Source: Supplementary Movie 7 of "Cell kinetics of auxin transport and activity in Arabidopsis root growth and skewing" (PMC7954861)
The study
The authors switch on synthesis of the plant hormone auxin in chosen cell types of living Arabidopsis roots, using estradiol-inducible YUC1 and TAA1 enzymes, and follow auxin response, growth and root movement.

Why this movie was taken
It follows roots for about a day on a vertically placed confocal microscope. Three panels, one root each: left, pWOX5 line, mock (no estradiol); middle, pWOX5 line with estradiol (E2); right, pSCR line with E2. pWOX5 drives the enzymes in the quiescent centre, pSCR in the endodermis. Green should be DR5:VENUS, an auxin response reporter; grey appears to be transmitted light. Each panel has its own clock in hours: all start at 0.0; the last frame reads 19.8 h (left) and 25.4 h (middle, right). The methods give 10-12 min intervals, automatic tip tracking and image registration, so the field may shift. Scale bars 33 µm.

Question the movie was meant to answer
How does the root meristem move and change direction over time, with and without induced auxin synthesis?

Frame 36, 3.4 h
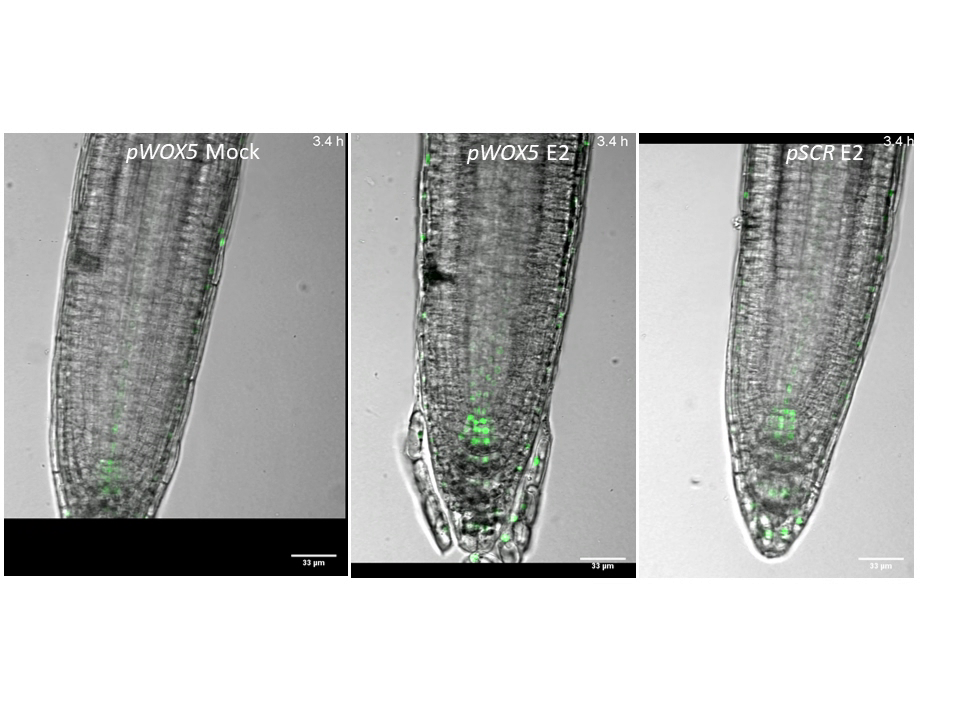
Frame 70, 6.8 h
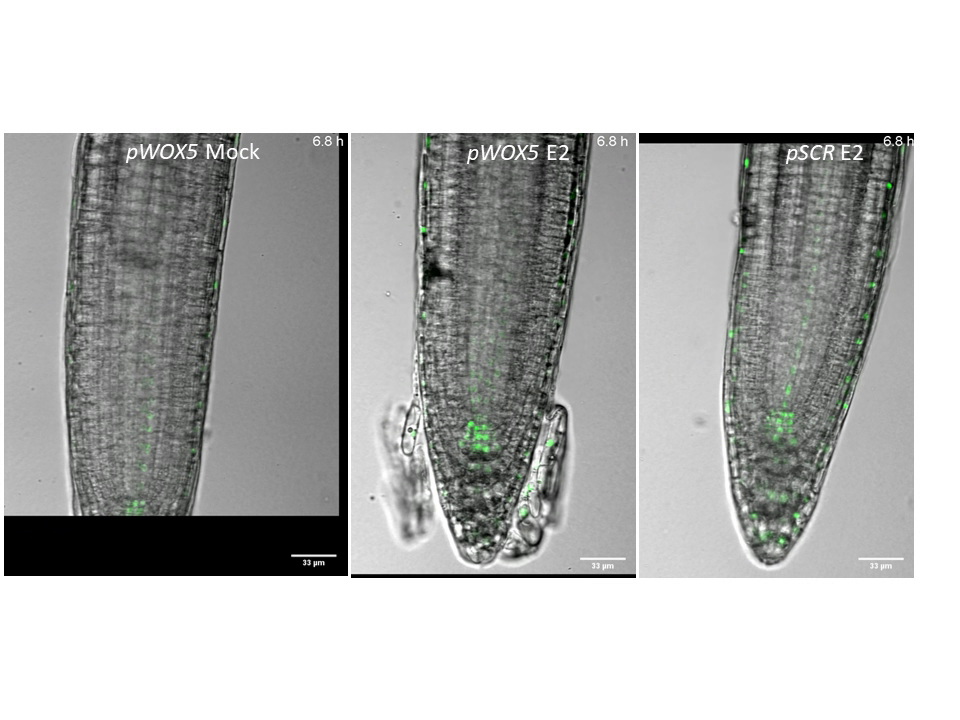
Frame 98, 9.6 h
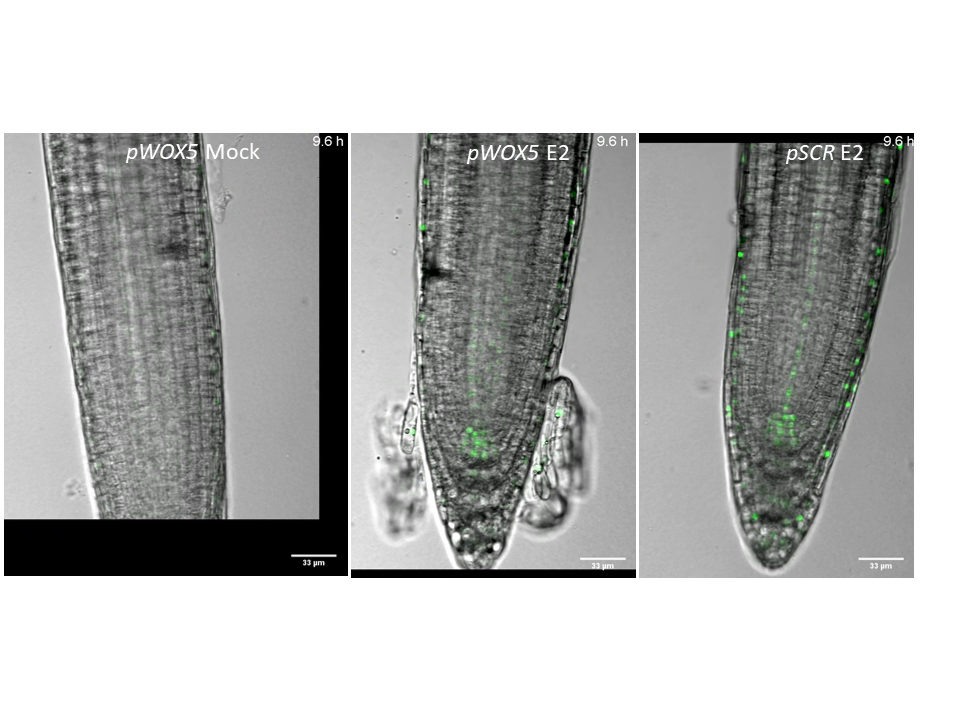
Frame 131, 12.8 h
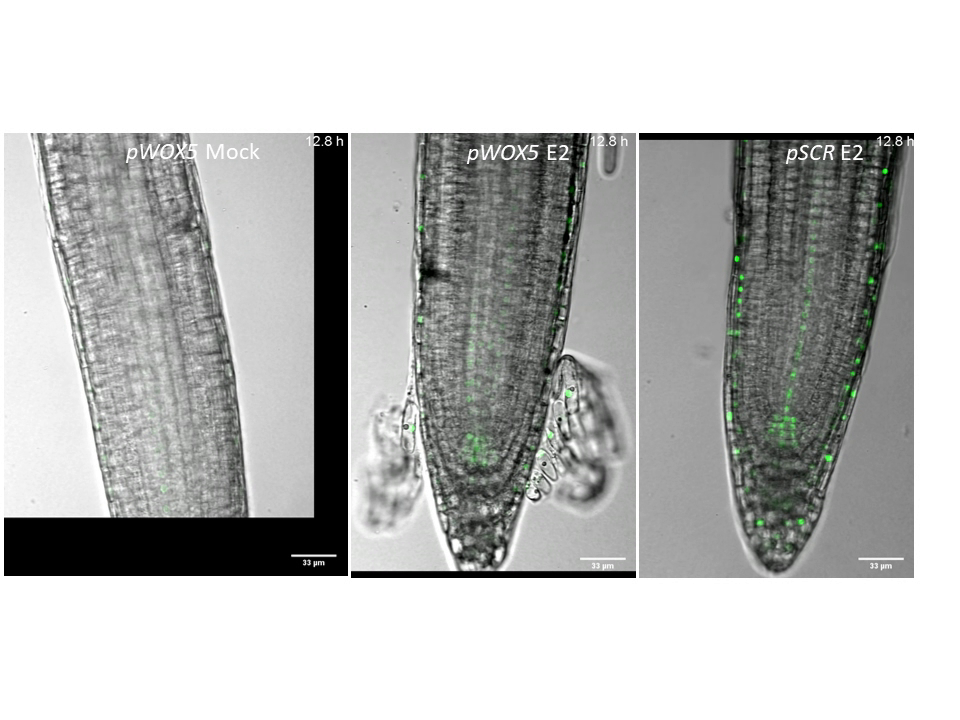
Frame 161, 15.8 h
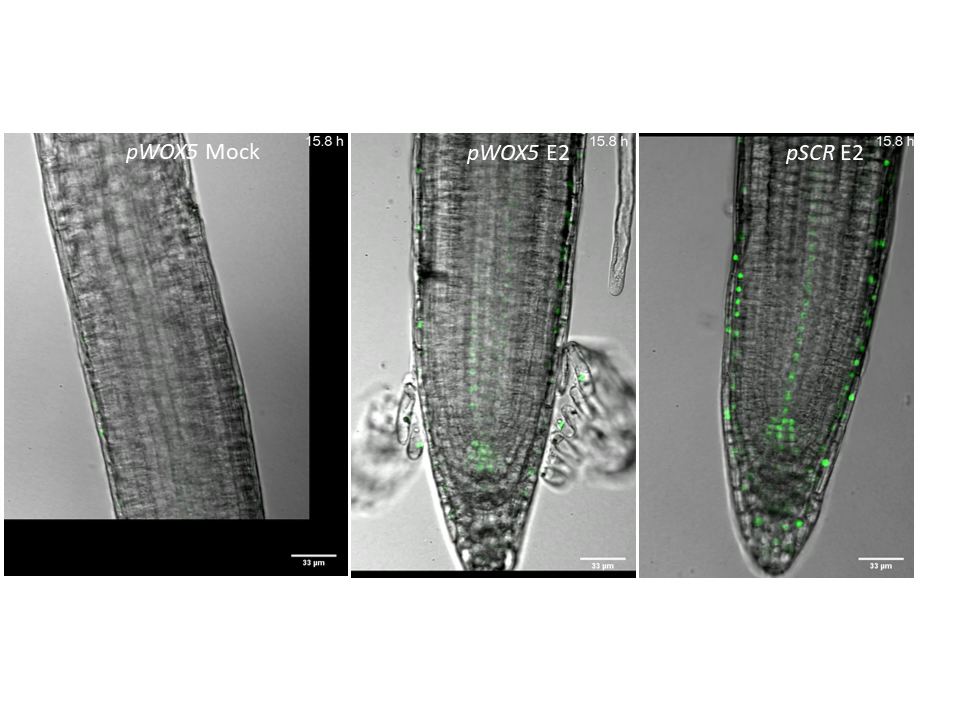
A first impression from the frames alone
The mock root rolls almost continuously while its turning comes in bouts. The mark moves from near one flank across the midline to near the other. Converting its position across the width to an angle gives roughly 10-12° of roll per h, with no obvious stop. The axis instead nearly pauses until about 5 h, turns, then holds again from about 9.6 to 11.6 h while the mark keeps crossing. If roll and turn shared one helical driver they should start and stop together. The dissociation suggests steady twisting behind the meristem plus a separate intermittent bending process. The marks in both slow roots stay on their flanks.

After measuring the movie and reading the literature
Control roots' rolling and turning are not locked
In three control roots, slow spinning about the root's long axis and changes of heading in the image did not keep a fixed relation: two roots went on turning after they had stopped spinning, and one reversed its turn while still spinning the same way.

What cannot be tested comes first. Separate mechanisms would need three-dimensional heading and twisting mutants; these flat films hold neither. What can be tested is whether axial roll and in-plane turning keep a fixed relation.

In the Movie 7 mock root the turning bouts are real. The axis moved from about -24 to -9 degrees by 3.2 h, almost paused until 6.2 h, turned until about 9.6 h, nearly paused to about 11.5 h, then turned in two further bouts. The mark kept crossing in both early pauses, at about 10-13 and 6-9 degrees/h of roll.

The steadiness is not real. Roll was fastest, 15-18 degrees/h, inside a turning bout, and stopped near 11-11.6 h with the mark at 0.7 of the half-width. Independently of the mark, the cell-file pattern stops decorrelating from about 11 h. Non-rolling NAA and estradiol roots score 0.6 to 0.97 on that measure and the rolling Movie 4 mock mostly below 0.5. The heading changed by about 12 degrees more. Values at 14-16 h (0.46-0.53) are ambiguous, but those at 12-14 h and after 16 h, when turning occurred, are clear.

Three mock roots were examined. Turning without detectable roll occurs in two: Movie 7, and Movie 5, whose files are still at 8-11 h while the axis swings back about 17 degrees. In Movie 4, marks on opposite faces cross oppositely, proving rotation, and keep their sense while turning reverses near 4.8 h. Sustained roll through a turning pause, the reader's own claim, is seen only in Movie 7.

Several measurements favour coupling. Roll and turn rates in Movie 7 correlate at 0.46 (p=0.09). In Movie 5 roll stops near the time turning first pauses. In Movie 4 the marks slow about when turning ends. Pauses could also hide bends in depth, and friction between glass and agar could link the motions irregularly. In Movie 7 ageing of the tissue may contribute to the stop. A strictly proportional in-plane coupling is excluded for these roots; a partly shared driver is not.

The source paper reports rotation and its loss under auxin, without rates or comparison with heading in what I opened: Fig. 2, Supplementary Figs 5-6, captions, keyword passages and reviews. Supplementary Fig. 12 was not opened. The nearest work I opened, PMC5387210, already describes rotation preceding bending and a mutant dissociation from still images; PMC11579438 argues for coupling. What remains new is following both in the same living roots, three of them, so I score this as a modest new case of a known kind.

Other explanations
1. One helical or circumnutation driver, with turning pausing only because the bend is momentarily towards or away from the viewer (about 30%). For: only in-plane heading is visible; the coincidences listed above; detrended heading in Movie 7 peaks near 3, 8-9, 13 and 17-18 h, about every 5 h. It explains roll during a pause, and can explain reversal. Against: it does not easily give many degrees of in-plane turn with files static, seen in 2 of 3 mock roots.
2. Stick-slip or rolling against glass and agar (about 10%, may coexist). For: roots on this type of setup grow between coverglass and agar; a published model suggests rolling without slipping. Untested: contact cannot be seen.
3. Roll stops because the marked tissue leaves the growing zone (may contribute in Movie 7, where cells in view become long; clearer files could also raise the persistence score). Against as the sole cause: the mark itself stops too, and in Movie 5 the files stop with the tip still in view.
4. Focus, registration or deep-wound artefact (about 5%). Against: marks on opposite faces cross oppositely, files agree with the mark, non-rolling roots score high, and black borders in Movies 5 and 7 stay axis-aligned, so their registration did not rotate the image. Movie 5 has splice-like jumps at about 8, 12.6 and 15.8 h; only 8-11 h is used.

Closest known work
Nearest: PMC5387210 (opened by keyword). It states that waves alternate in hand with cell-file rotation, that rotation usually precedes bending, and that tno1 resistance to PPD-induced skewing is independent of PPD-induced rotation. Same: rotation and direction can come apart. Left as new: following both over time in the same living root.
PMC9187721 (opened): stick-grow-bend-slip model; cites periodic twisting and leaves it unexplained. No simultaneous roll and turn record in the passages returned.
PMC11579438 (opened): phosphate increases cell-file rotation, skewing and circumnutation together, arguing for coupling; root angle every 10 min without live roll.
PMC5498147 (opened): the vertical microscope and TipTracker; no roll measurement in the passages returned.
PMC3533921 (opened): waving and skewing persist without gravity; nothing returned on roll versus turn.
PMC7954861: source paper, above.
The classic Okada and Shimura 1990 and Simmons 1995 papers are cited by these but were not opened, so live precedent there is not excluded.

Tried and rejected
First dark-blob tracker hit its step limit and invented a 4.6-6.0 h pause; replaced by a mark profile referenced to neighbouring rows. One-step image correlation always peaked near zero shift because front, middle and back are superimposed; it could not measure roll and was replaced by 1-h persistence with controls. Shift-based roll rates in a check are aliased and unused; its third band crashed. Handedness not assigned because the focal side is unknown. Movie 4 angles after 15 h are unreliable (wedge vanishes), mark A is lost after about 16 h, and Movie 4 persistence stays low to about 17 h, so a clear roll stop is not dated there. Movie 5 persistence after about 14 h is disturbed by splices and unused. Deep-wound artefact judged unlikely, not tested in z.

